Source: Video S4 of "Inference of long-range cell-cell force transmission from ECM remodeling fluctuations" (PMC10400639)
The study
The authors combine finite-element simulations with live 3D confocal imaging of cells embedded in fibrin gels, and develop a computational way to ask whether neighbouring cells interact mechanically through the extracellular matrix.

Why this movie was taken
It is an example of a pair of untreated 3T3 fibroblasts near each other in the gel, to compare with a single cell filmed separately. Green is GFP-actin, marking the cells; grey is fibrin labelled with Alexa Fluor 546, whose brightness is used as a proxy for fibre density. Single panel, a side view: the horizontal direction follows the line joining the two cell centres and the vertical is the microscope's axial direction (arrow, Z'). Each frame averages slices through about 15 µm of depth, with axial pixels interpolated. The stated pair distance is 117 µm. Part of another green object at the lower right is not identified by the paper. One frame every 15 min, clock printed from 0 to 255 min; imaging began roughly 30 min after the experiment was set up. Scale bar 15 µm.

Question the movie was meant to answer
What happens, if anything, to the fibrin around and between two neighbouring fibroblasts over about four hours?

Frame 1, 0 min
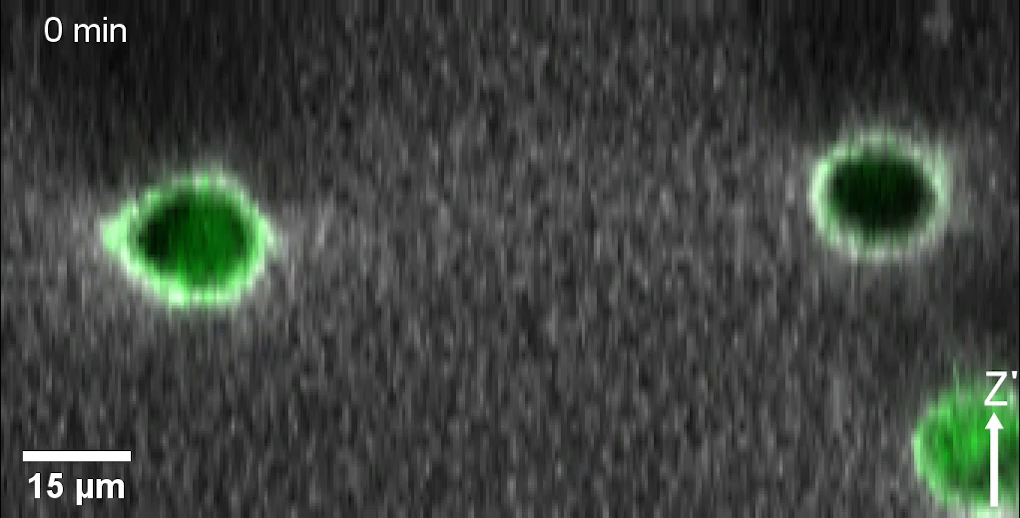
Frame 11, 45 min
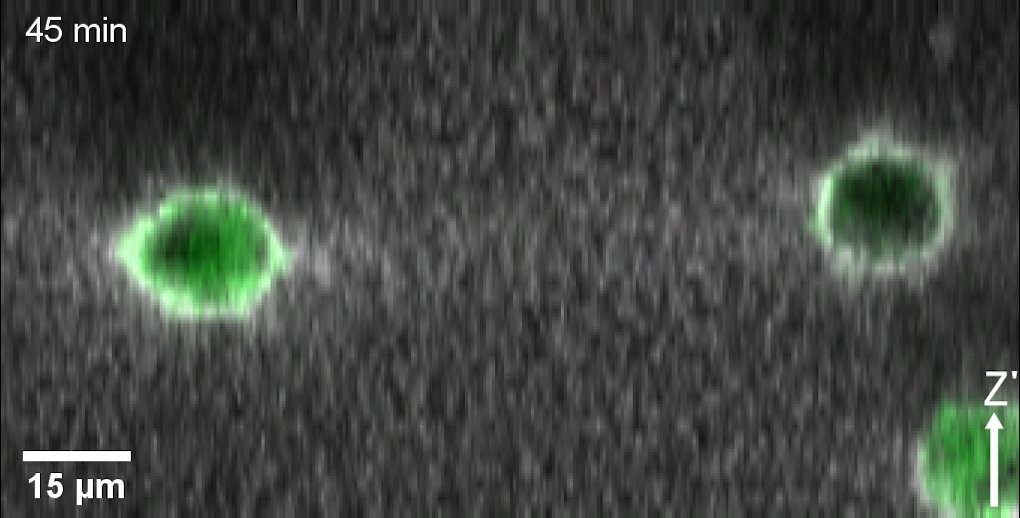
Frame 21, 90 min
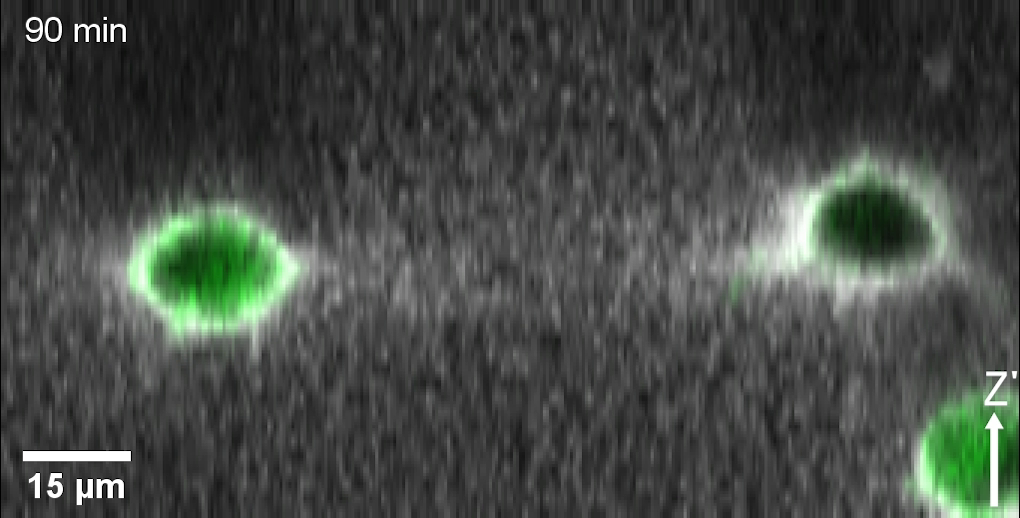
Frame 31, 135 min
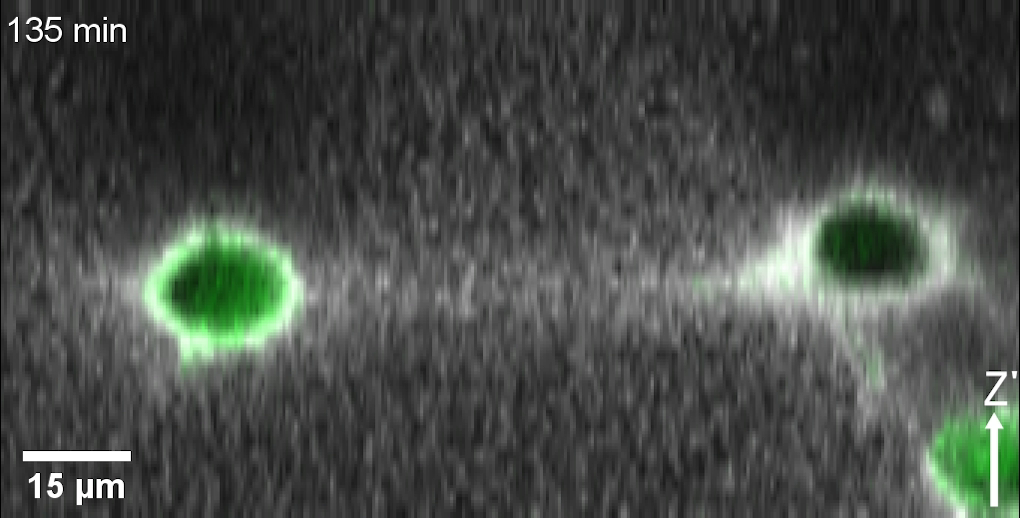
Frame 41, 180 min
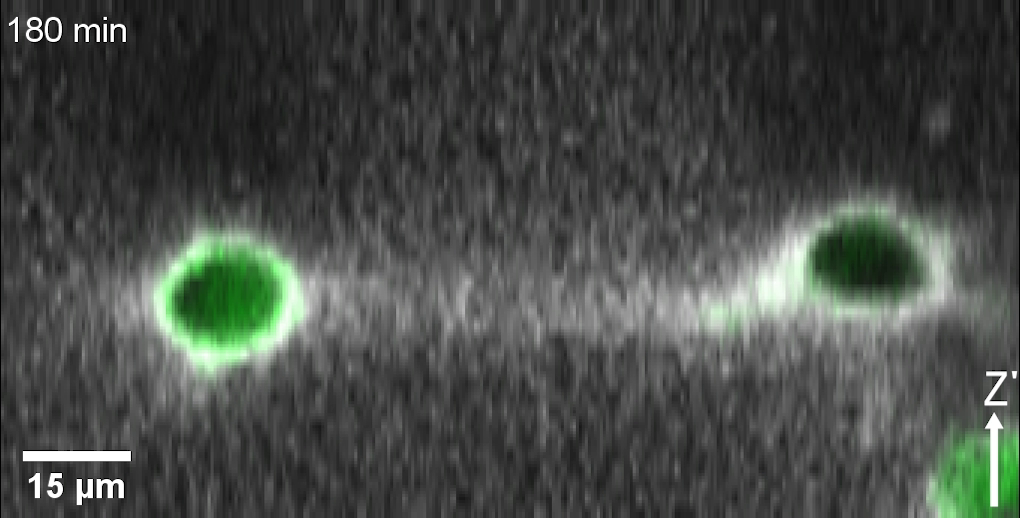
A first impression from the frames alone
The cell that does not protrude travels along the axis first, as if towed by its neighbour. Seen: by my estimate against the scale bar, the left cell's centre moves roughly 6 µm toward its neighbour by 195 min and roughly 10 µm by 255 min, with no long leading protrusion. The right cell carries the conspicuous protrusion, yet its body moves only about 1-2 µm before 195 min. The speck above the right cell and the third cell show no matching sideways shift, so uniform lateral drift of the view is a poor explanation. The earlier notes left drift open. Inference: the right cell may haul in the fibrin and carry a weakly active cell with it. That would bring cells together by matrix transport rather than by migration. The left cell's own traction or slow amoeboid movement could also do it.

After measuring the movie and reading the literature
"Towed" fibroblast mostly moves with the gel
In one filmed pair the left fibroblast shifts about 9 µm toward its neighbour in four hours, but fibrin in 11 of 13 tracked patches shifts the same way by 4–8 µm, so most of the movement is shared with the gel and what moves the gel was not tested.

The reader saw a rounded fibroblast travel toward a neighbour that had extended a protrusion, and asked whether the neighbour was reeling it in through the fibrin. What drives the movement cannot be tested here: nothing was cut, inhibited or replaced by a bead, and the view has no fixed landmark.

In this one pair the shift is real. The left cell's centre moves 5.4 µm by 195 min and 9.0 µm by 255 min; the right body moves 1.4 µm the other way by 195 min. Part is shape change, because the rear comes in more than the front advances.

The reader set drift aside because a speck stays put. It does, but it sits in the one region that does not move. Fibrin in 11 of 13 tracked patches moves right by 4.1–7.6 µm by 255 min; the two at the far right edge move 1.6 µm left.

Beside the left cell, cell and fibrin agree within 0.8 µm on all four sides at 120 min. By 255 min the cell leads by 0.7 µm behind, 4.1 ahead and about 2.5 above and below. About three quarters of its travel is therefore shared with the gel, which supports matrix transport over migration.

Towing by the right cell is weaker. Against it, the largest fibrin shift is behind the left cell, similar shifts occur well off the axis, and rightward steps precede the visible protrusion. For it, the shift declines mildly across the gap away from the right cell, the 60–75 min step is clearly graded (1.7, 1.5, 1.0, 0.6 µm), and fibrin converges on the right cell by about 7 µm relative to the right edge. I put towing at about 20%.

Comparison is thin. In the pair without a band, both cells and the fibrin between them drift together by 3–4 µm with no approach; around a lone cell fibrin shifts at most 1.3 µm. Shared lateral drift thus appears in one of two other movies, and approach in none. The lone-cell result does not help the bulk-drift reading, although its gel also sinks.

The source figure shows the shift without comment, and its Methods mention axial drift from whole-gel contraction. The nearest opened paper already reports fibroblasts displacing collagen while rarely migrating, and bulk fibrin compaction is also known. What remains is a rough single-pair estimate of gel carriage, and a caution about reading cell approach as migration or towing.

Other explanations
1. Right cell tows the left cell through fibrin (about 20%). For: fibrin left of it converges by about 7 µm relative to fibrin on its right; mild gap gradient; the graded 60–75 min step; band; no comparable drift around a lone cell. Against: largest shift is behind the left cell; similar shift well above and below the axis; drift starts before the visible protrusion (though contraction could precede protrusion); weakest step correlation among left-side patches is the one beside the right cell.
2. Left cell's own migration is the main cause (about 10%). For: up to 4.1 µm lead over fibrin ahead, 2.4–2.5 µm above and below, rear retraction, late point. Against: 0.7 µm relative to fibrin behind; within 0.8 µm on all four sides at 120 min.
3. Stage or reslice artefact alone (about 5%). For: shared steps across patches. Against: static right edge, closing separation, view not recentred on either cell.
The third cell or cells outside the slab could drive the gel; not testable.

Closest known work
Nearest opened: PMC2764386, ocular fibroblasts in collagen pull fibres toward their bodies with net matrix displacement while migration is rare (1 of 32 cells over 4 h translocated). Same: matrix moves more than cells migrate. Differs: collagen; no pair, no cell shown riding in the gel. Left as new: only a rough measurement, in one pair, that about three quarters of a cell's shift is shared with nearby fibrin.
PMC7552779 (opened): corneal fibroblasts cause global fibrin height loss and compacted tracks between cells; differs in not tracking cell carriage.
PMC10400639 (source, opened): same pair, fibre density and axial drift only.
PMC2711623 and PMC6478854: search listing only; neighbour effects over hundreds of µm in fibrin, and active macrophage migration to deformation sources.

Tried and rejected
Third-cell edge as landmark: jumps tens of px. Right-cell core after 195 min: segmentation switches objects. Texture tracking at x about 680–850: 0.4–2.2 µm by columns, -1.7 in two-frame steps, against 4.1–5.9 µm in nearby boxes, with one step at the search limit. S6 outer boxes show small vertical shifts (0.6, 2.0 µm) unlike the middle (12–14 µm), so their lateral values are doubtful. S7 fibrin and S5 not tracked. Searches for pair-coupling and gel self-organisation papers found nothing closer. A check's first printed line is mislabelled (it is 105, 180, 240, 255 min); the cell-minus-fibrin values use correct times. My first draft called the gap profile flat and left out the graded 60–75 min step; both are corrected.

